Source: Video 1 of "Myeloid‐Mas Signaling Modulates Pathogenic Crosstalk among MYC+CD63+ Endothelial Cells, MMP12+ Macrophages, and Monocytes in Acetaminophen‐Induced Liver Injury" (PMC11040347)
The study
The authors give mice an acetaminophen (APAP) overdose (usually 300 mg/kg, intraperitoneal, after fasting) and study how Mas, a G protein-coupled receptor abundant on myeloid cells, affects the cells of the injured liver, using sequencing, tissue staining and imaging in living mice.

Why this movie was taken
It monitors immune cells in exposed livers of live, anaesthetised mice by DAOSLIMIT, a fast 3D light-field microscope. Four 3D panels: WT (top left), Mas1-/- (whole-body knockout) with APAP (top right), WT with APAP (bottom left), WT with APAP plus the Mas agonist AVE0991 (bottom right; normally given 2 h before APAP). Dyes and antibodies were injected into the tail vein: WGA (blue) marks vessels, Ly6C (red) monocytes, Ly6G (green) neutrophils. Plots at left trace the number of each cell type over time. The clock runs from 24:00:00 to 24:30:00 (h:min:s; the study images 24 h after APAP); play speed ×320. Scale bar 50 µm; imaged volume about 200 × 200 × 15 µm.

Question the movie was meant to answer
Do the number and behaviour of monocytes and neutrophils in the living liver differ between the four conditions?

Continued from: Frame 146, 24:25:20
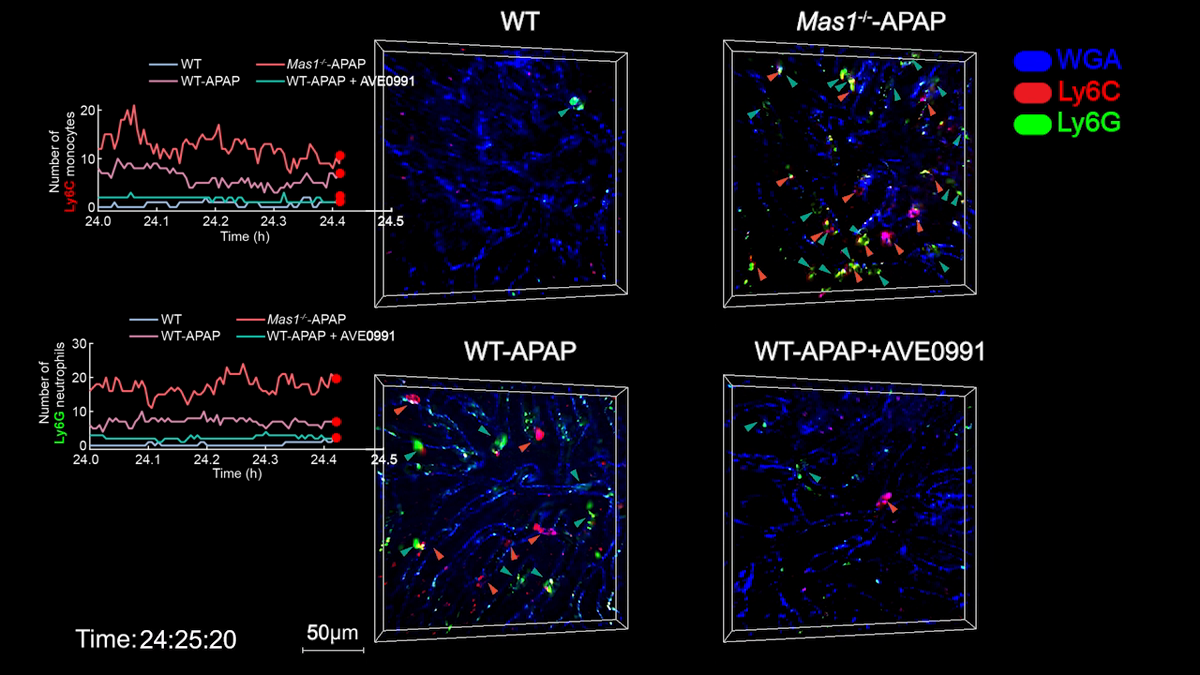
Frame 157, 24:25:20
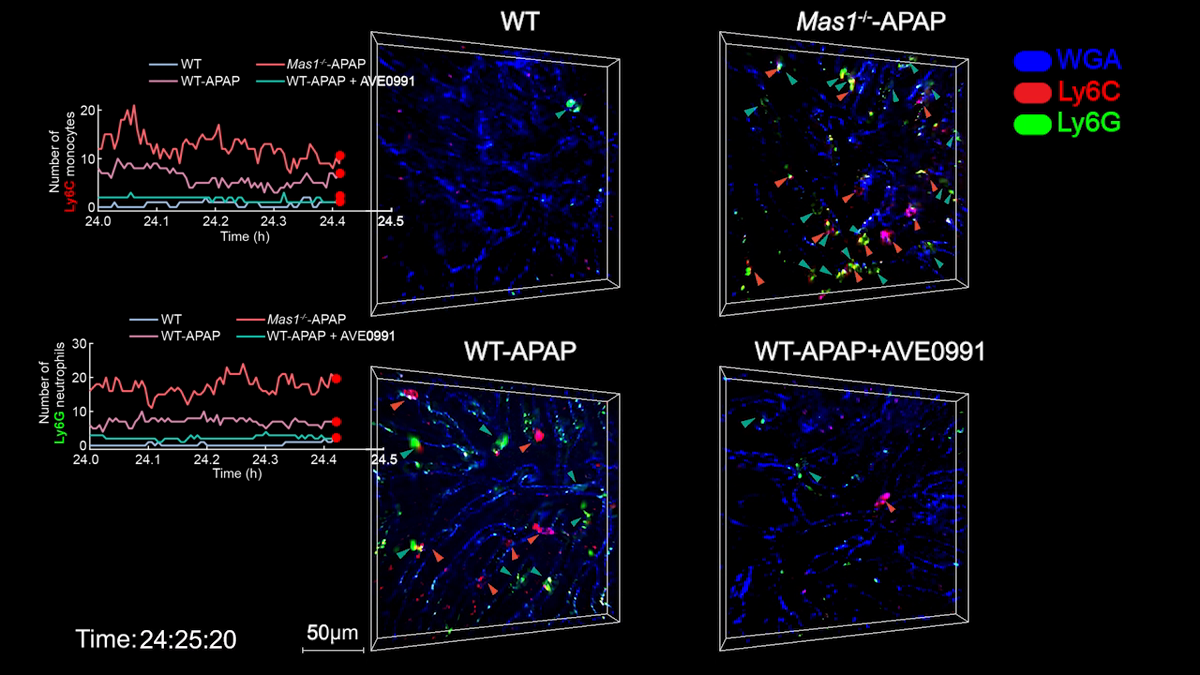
The livers show no new behaviour: the clock stays at 24:25:20, the counts are fixed, and the marked cells keep their shapes and neighbours as the volumes turn further. This adds nothing about arrest or migration.

The counted neutrophils do differ in size. In WT-APAP, several marked Ly6G bodies are about 10 µm across, as expected for whole neutrophils. Of the two in the AVE0991-treated liver, one is a spot about 4 µm wide that has stayed in place since 24:00:00, even while a Ly6G cell came and went beside it, so it is probably a fragment or captured antibody. The other is the loose group of spots left where a ring-shaped Ly6G cell settled about 3 min earlier, and is more likely a real cell. Whole neutrophils there could therefore be even scarcer than the count suggests. Some marked Ly6G signals in the Mas1-/- liver are equally small, so my earlier description of its neutrophil excess as the firmer difference needs tempering: fragments or split signals could inflate it.

The Mas1-/- WGA pattern remains discontinuous, still compatible with sinusoidal damage, but uneven labelling or vessels leaving the thin volume could look the same.

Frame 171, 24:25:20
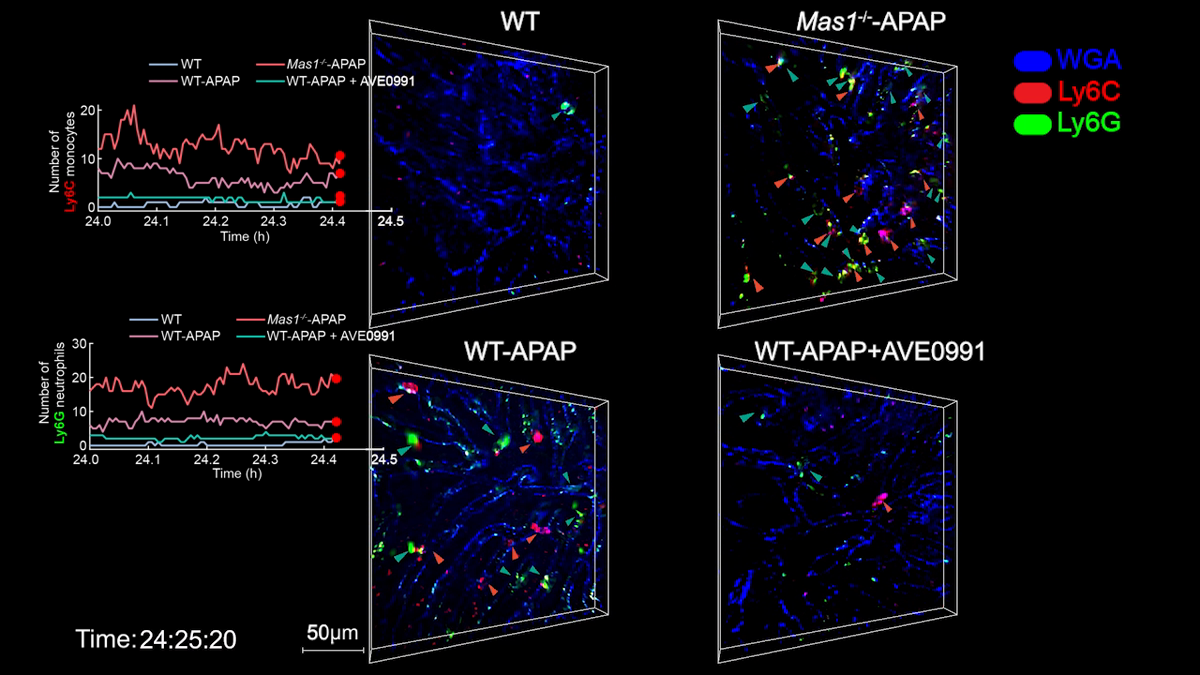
The livers show no new behaviour: the clock stays at 24:25:20, the counts are fixed, and every marked cell keeps its shape and neighbours while the volumes turn further. The tilt still does not separate the double-labelled bodies in the lower Mas1-/- vessels, so Ly6C-expressing neutrophils and tightly apposed cells both remain possible.

The WT-APAP sinusoids also carry many small puncta, often with Ly6G and WGA signal together, strung along the vessel walls and left unmarked. These are probably not whole leukocytes; they could be neutrophil fragments, or antibody taken up by sinusoidal endothelium or Kupffer cells, both of which are strong scavengers in other work. They are much sparser in the AVE0991-treated liver, which could reflect fewer neutrophils shedding material or simply different labelling. The counts therefore describe cell-like bodies only, not all the Ly6G signal in the tissue.

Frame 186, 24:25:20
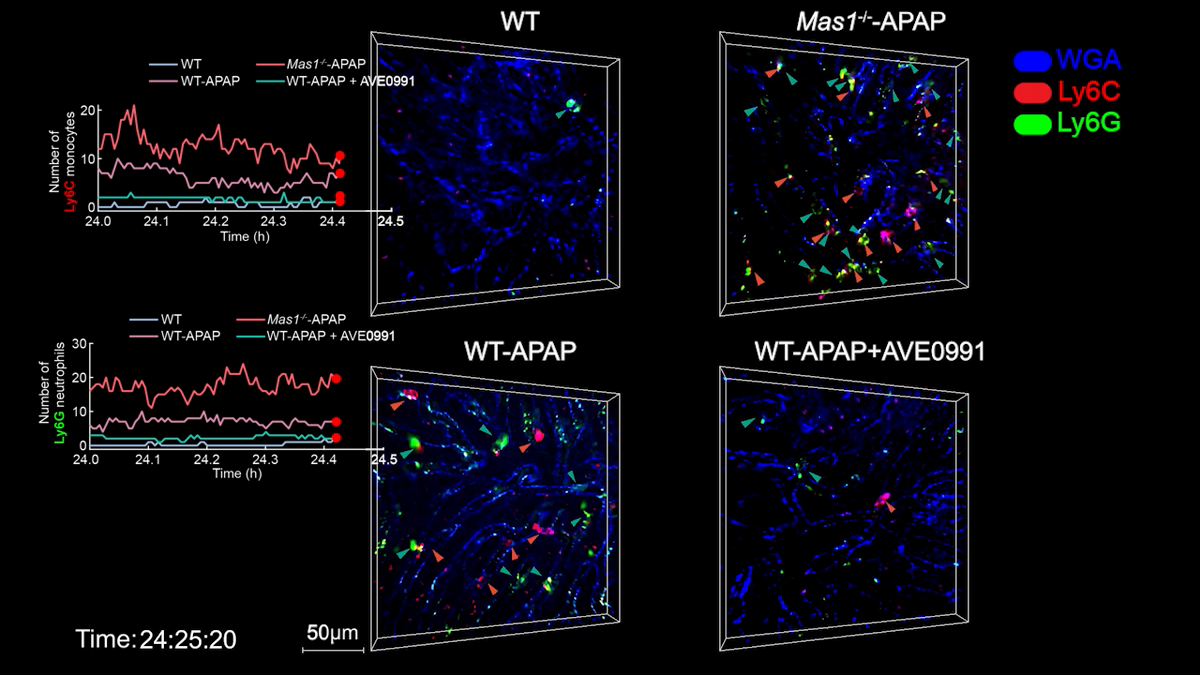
The livers show no new behaviour: the clock stays at 24:25:20, the counts are fixed, and the marked cells keep their shapes and neighbours as the volumes turn back toward a frontal view. Nothing can be added about crawling, arrest or exchange.

The Mas1-/- liver does show where its leukocytes lie relative to vessels. Much of one side has little WGA signal, yet a few marked cells sit there, including one double-labelled body counted as a monocyte despite strong Ly6G signal. These cells may have left the sinusoids, or may be held in sinusoids that WGA reached poorly; in other work, APAP injury disrupts sinusoidal endothelium and congests flow around central veins. Because the antibodies were also given by vein, a labelled cell could have been marked in blood before leaving it. Without an independent wall marker, missing WGA cannot prove extravasation.

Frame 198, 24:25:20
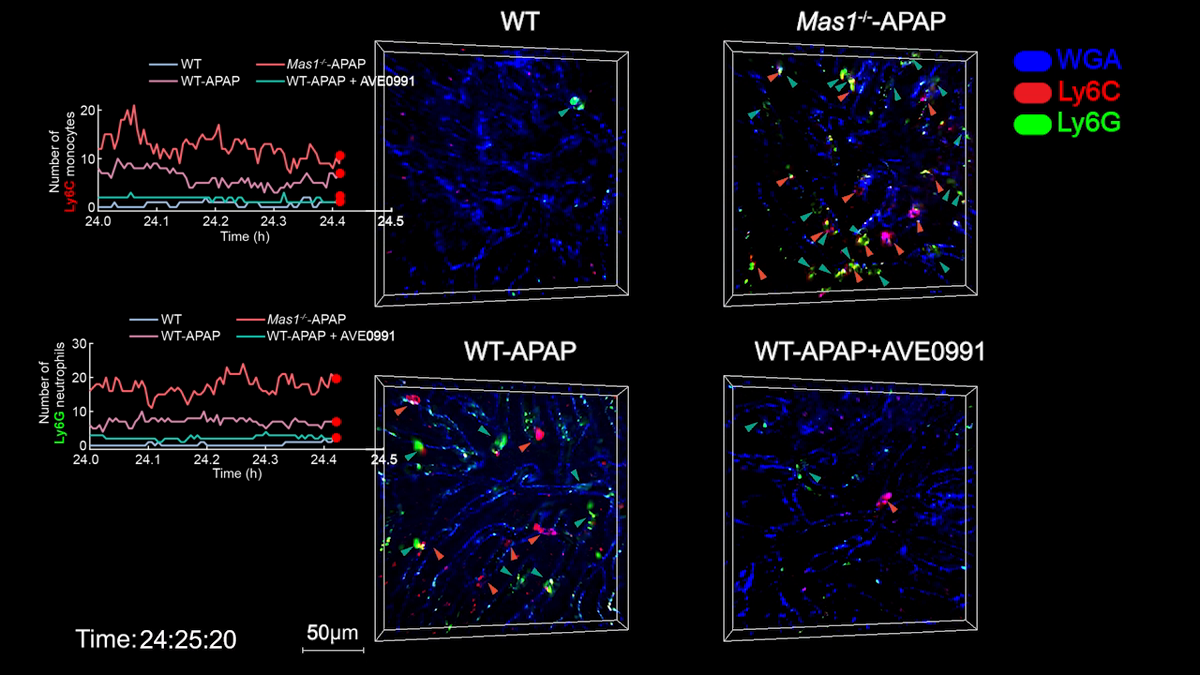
The livers show no new behaviour: the clock stays at 24:25:20, the counts are fixed, and the marked cells keep their shapes and neighbours as the volumes turn closer to face-on. Nothing here speaks to crawling, arrest or exchange.

The sinusoids do give a hint about where each field lies in the lobule. In the AVE0991-treated liver, WGA-lined vessels near the lone monocyte fan together toward one edge, as sinusoids do when they approach a central vein, whereas in WT-APAP they run as long, roughly parallel curves. If that edge is pericentral, the treated field samples the zone where APAP necrosis and recruitment are usually strongest, so its few leukocytes would be more telling. This is a guess, because no vein or zonal marker is visible and portal vessels can look similar. Differences in sampled zone could otherwise contribute to the count differences.

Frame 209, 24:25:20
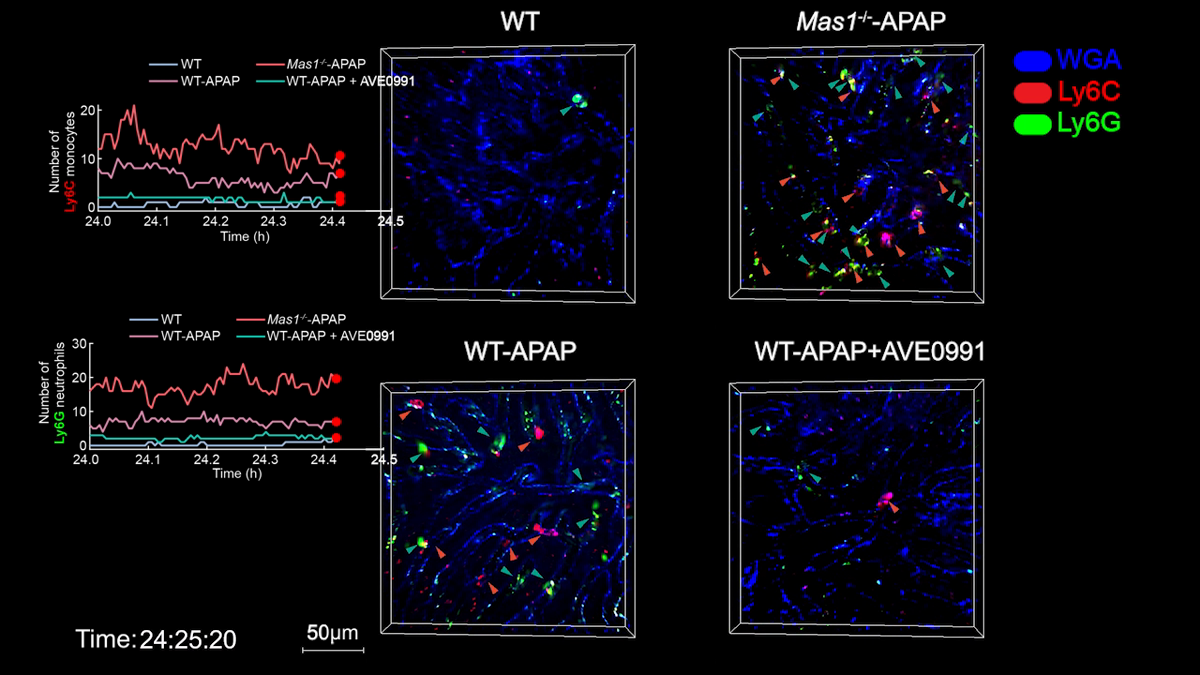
The livers show no new behaviour: the clock stays at 24:25:20, the counts are fixed, and the marked cells keep their shapes and neighbours as the volumes turn through face-on. Crawling, arrest and exchange therefore cannot be judged here.

One of the two counted neutrophils in the AVE0991-treated liver is, on closer view, a loose group of small Ly6G spots with a fainter streak, spanning roughly 20 µm beside a WGA-lined sinusoid. A ring-shaped Ly6G cell reached this vessel bend about 3 min before the clock stopped and broke up into these spots, so the group is most likely one stretched neutrophil, partly outside the imaged depth or with patchy antibody on its surface. Fragments left on the vessel wall or taken up by a Kupffer cell are less likely but not excluded. The lone monocyte, by contrast, is a single body that holds together at every angle, so it is the more secure cell. The second counted neutrophil, the small fixed spot, is the doubtful one, so the treated liver may hold only about one whole neutrophil.

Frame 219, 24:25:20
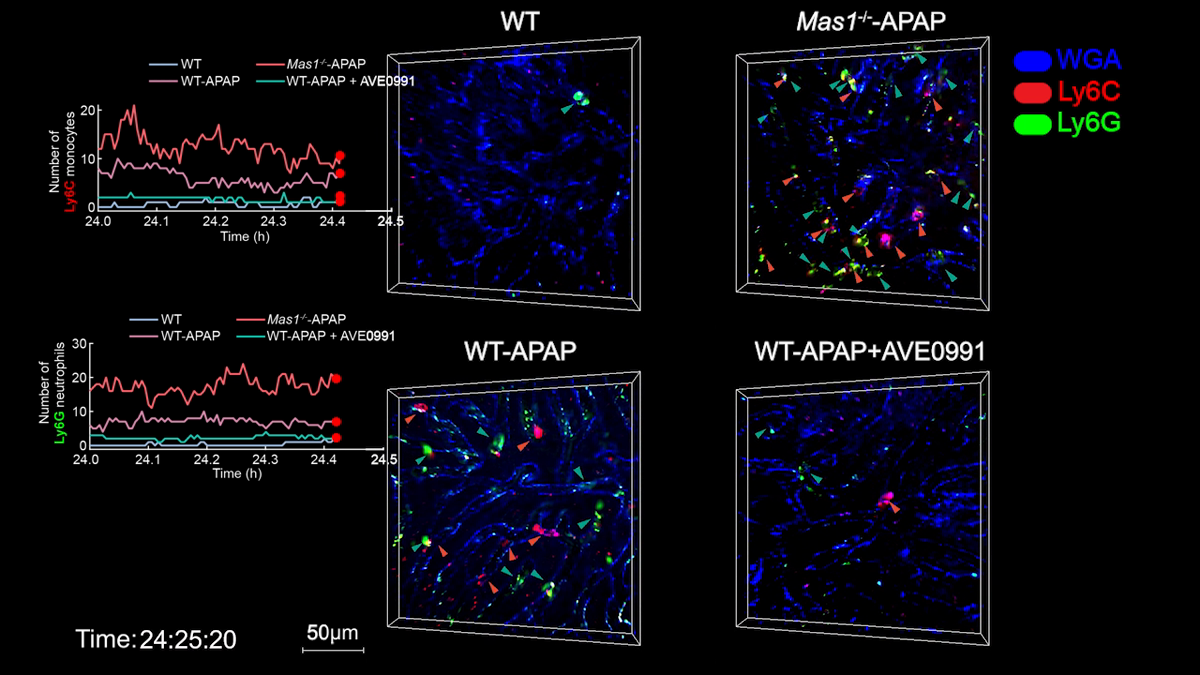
The livers show no new behaviour: the clock stays at 24:25:20, the counts are fixed, and the marked cells keep their shapes and neighbours as the volumes turn past face-on to the other side. Crawling, arrest and exchange still cannot be judged.

The lone monocyte in the AVE0991-treated liver is a polarised cell: its Ly6C signal forms a main body about 10 µm across with small lobes at one side, and these stay joined to it as the view turns. The lobes lie on the side toward which the cell had been crawling just before the clock stopped, so they are more probably leading protrusions than a trailing end, as expected of a cell still attached and remodelling its cortex. Patchy antibody on a rounded cell could look similar. While time is stopped, the lobes do not show whether the cell will move on.

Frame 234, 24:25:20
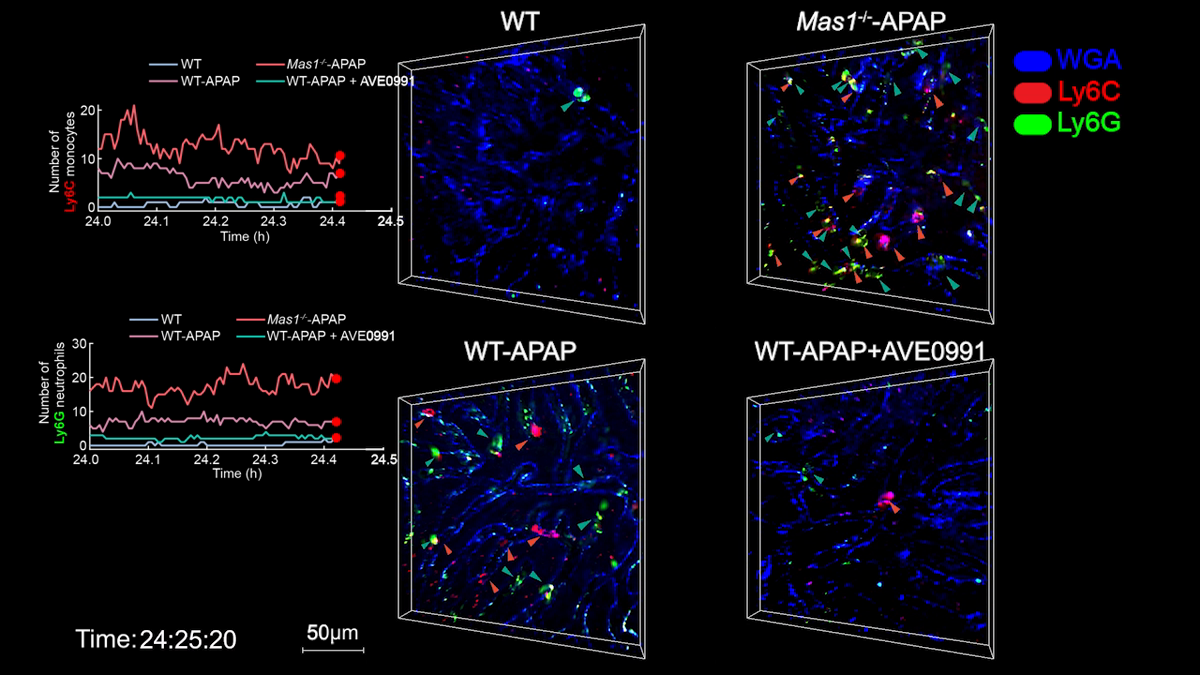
The livers show no new behaviour: the clock stays at 24:25:20, the counts are fixed, and the marked cells keep their shapes and neighbours as the volumes turn further to the other side. Crawling, arrest and exchange still cannot be judged.

The uninjured WT liver's lone Ly6G cell appears as two bright, adjoining parts, together about 15 µm long, and they stay joined as the view turns. The second part grew from the small lobe the cell began to put out at about 24:22, so this is most likely one neutrophil extending a broad protrusion or deforming to fit a narrow sinusoid; two touching neutrophils are less likely but not excluded. Either way, a firmly held neutrophil is possible without APAP, so adhesion alone does not mark injury. What separates the injured WT-APAP and Mas1-/- livers at this moment is how many such cells they hold.

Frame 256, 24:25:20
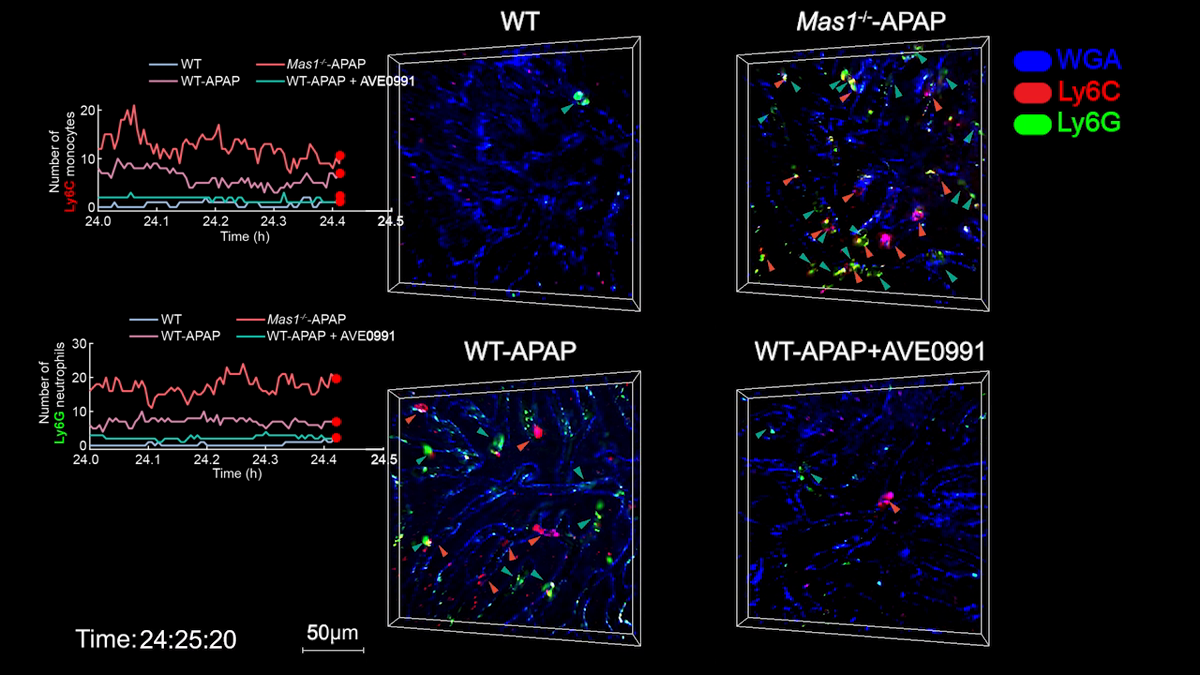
The livers show no new behaviour: the clock stays at 24:25:20, the counts are fixed, and the marked cells keep their shapes and neighbours as the volumes turn back toward face-on. Crawling, arrest and exchange still cannot be judged.

The WT-APAP monocytes are less uniform than their count of about seven suggests. Three are substantial Ly6C bodies: one ring-like, one compact and one elongated along a vessel. At least two other marked monocytes are faint or loose groups of small Ly6C spots. One of these is the leading body that had separated from the long Ly6C signal and was fading; the other had shifted about 10 µm along a neighbouring sinusoid just before the clock stopped. Such movement fits thinly stretched cells, or cells mostly outside the imaged depth, better than fixed membrane fragments, although fragments carried by flow remain possible. Conversely, a cell-sized Ly6G body beside a curved sinusoid there has no arrowhead, so the neutrophil count may miss some cells. Small differences between conditions should be read loosely.

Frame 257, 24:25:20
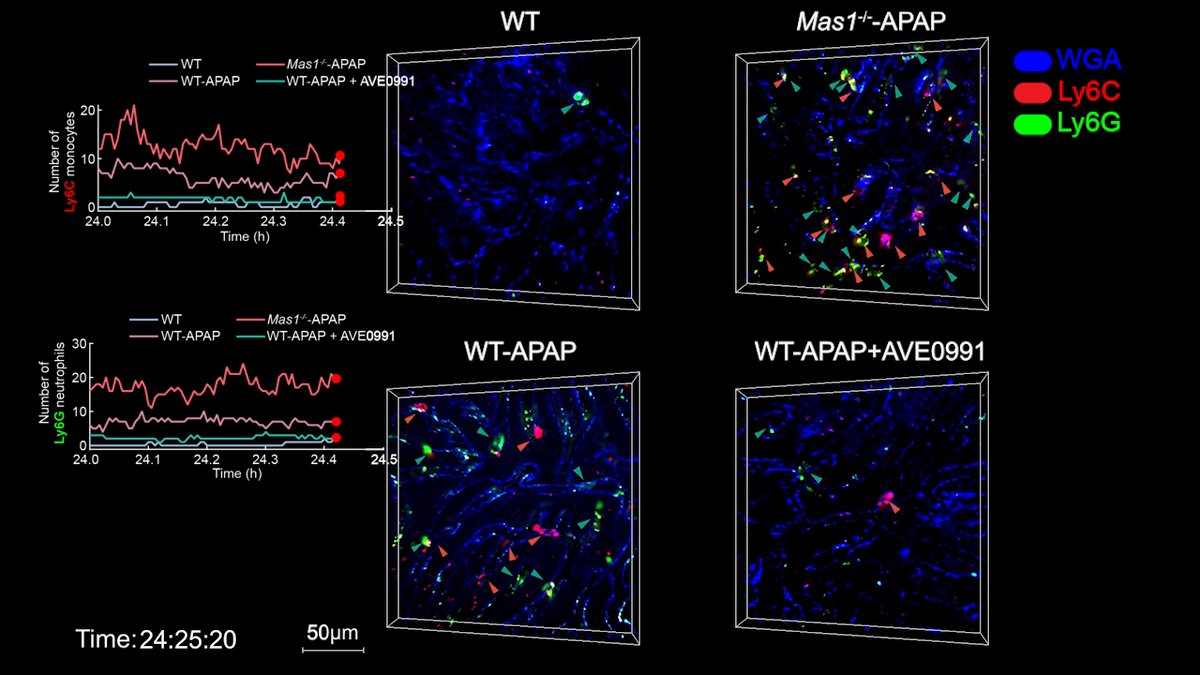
The livers show no new behaviour: the clock stays at 24:25:20, the counts are fixed, and the marked cells keep their shapes and neighbours through a very slight turn. Crawling, arrest and exchange still cannot be judged.

The Mas1-/- liver has only two marked monocytes that are cell-sized, about 10 µm across, and dominated by Ly6C; they lie near each other in the lower vessels. One or two weaker marked bodies are also mainly Ly6C, but most of the remaining monocyte arrowheads point to signals that carry clear Ly6G. If those are neutrophils, which express some Ly6C, the secure monocytes number about two to four, close to the three substantial ones in WT-APAP. The monocyte difference at this moment could then largely reflect neutrophils counted twice. Tightly apposed monocytes and neutrophils remain possible, and this one moment cannot reclassify the earlier, higher monocyte counts.

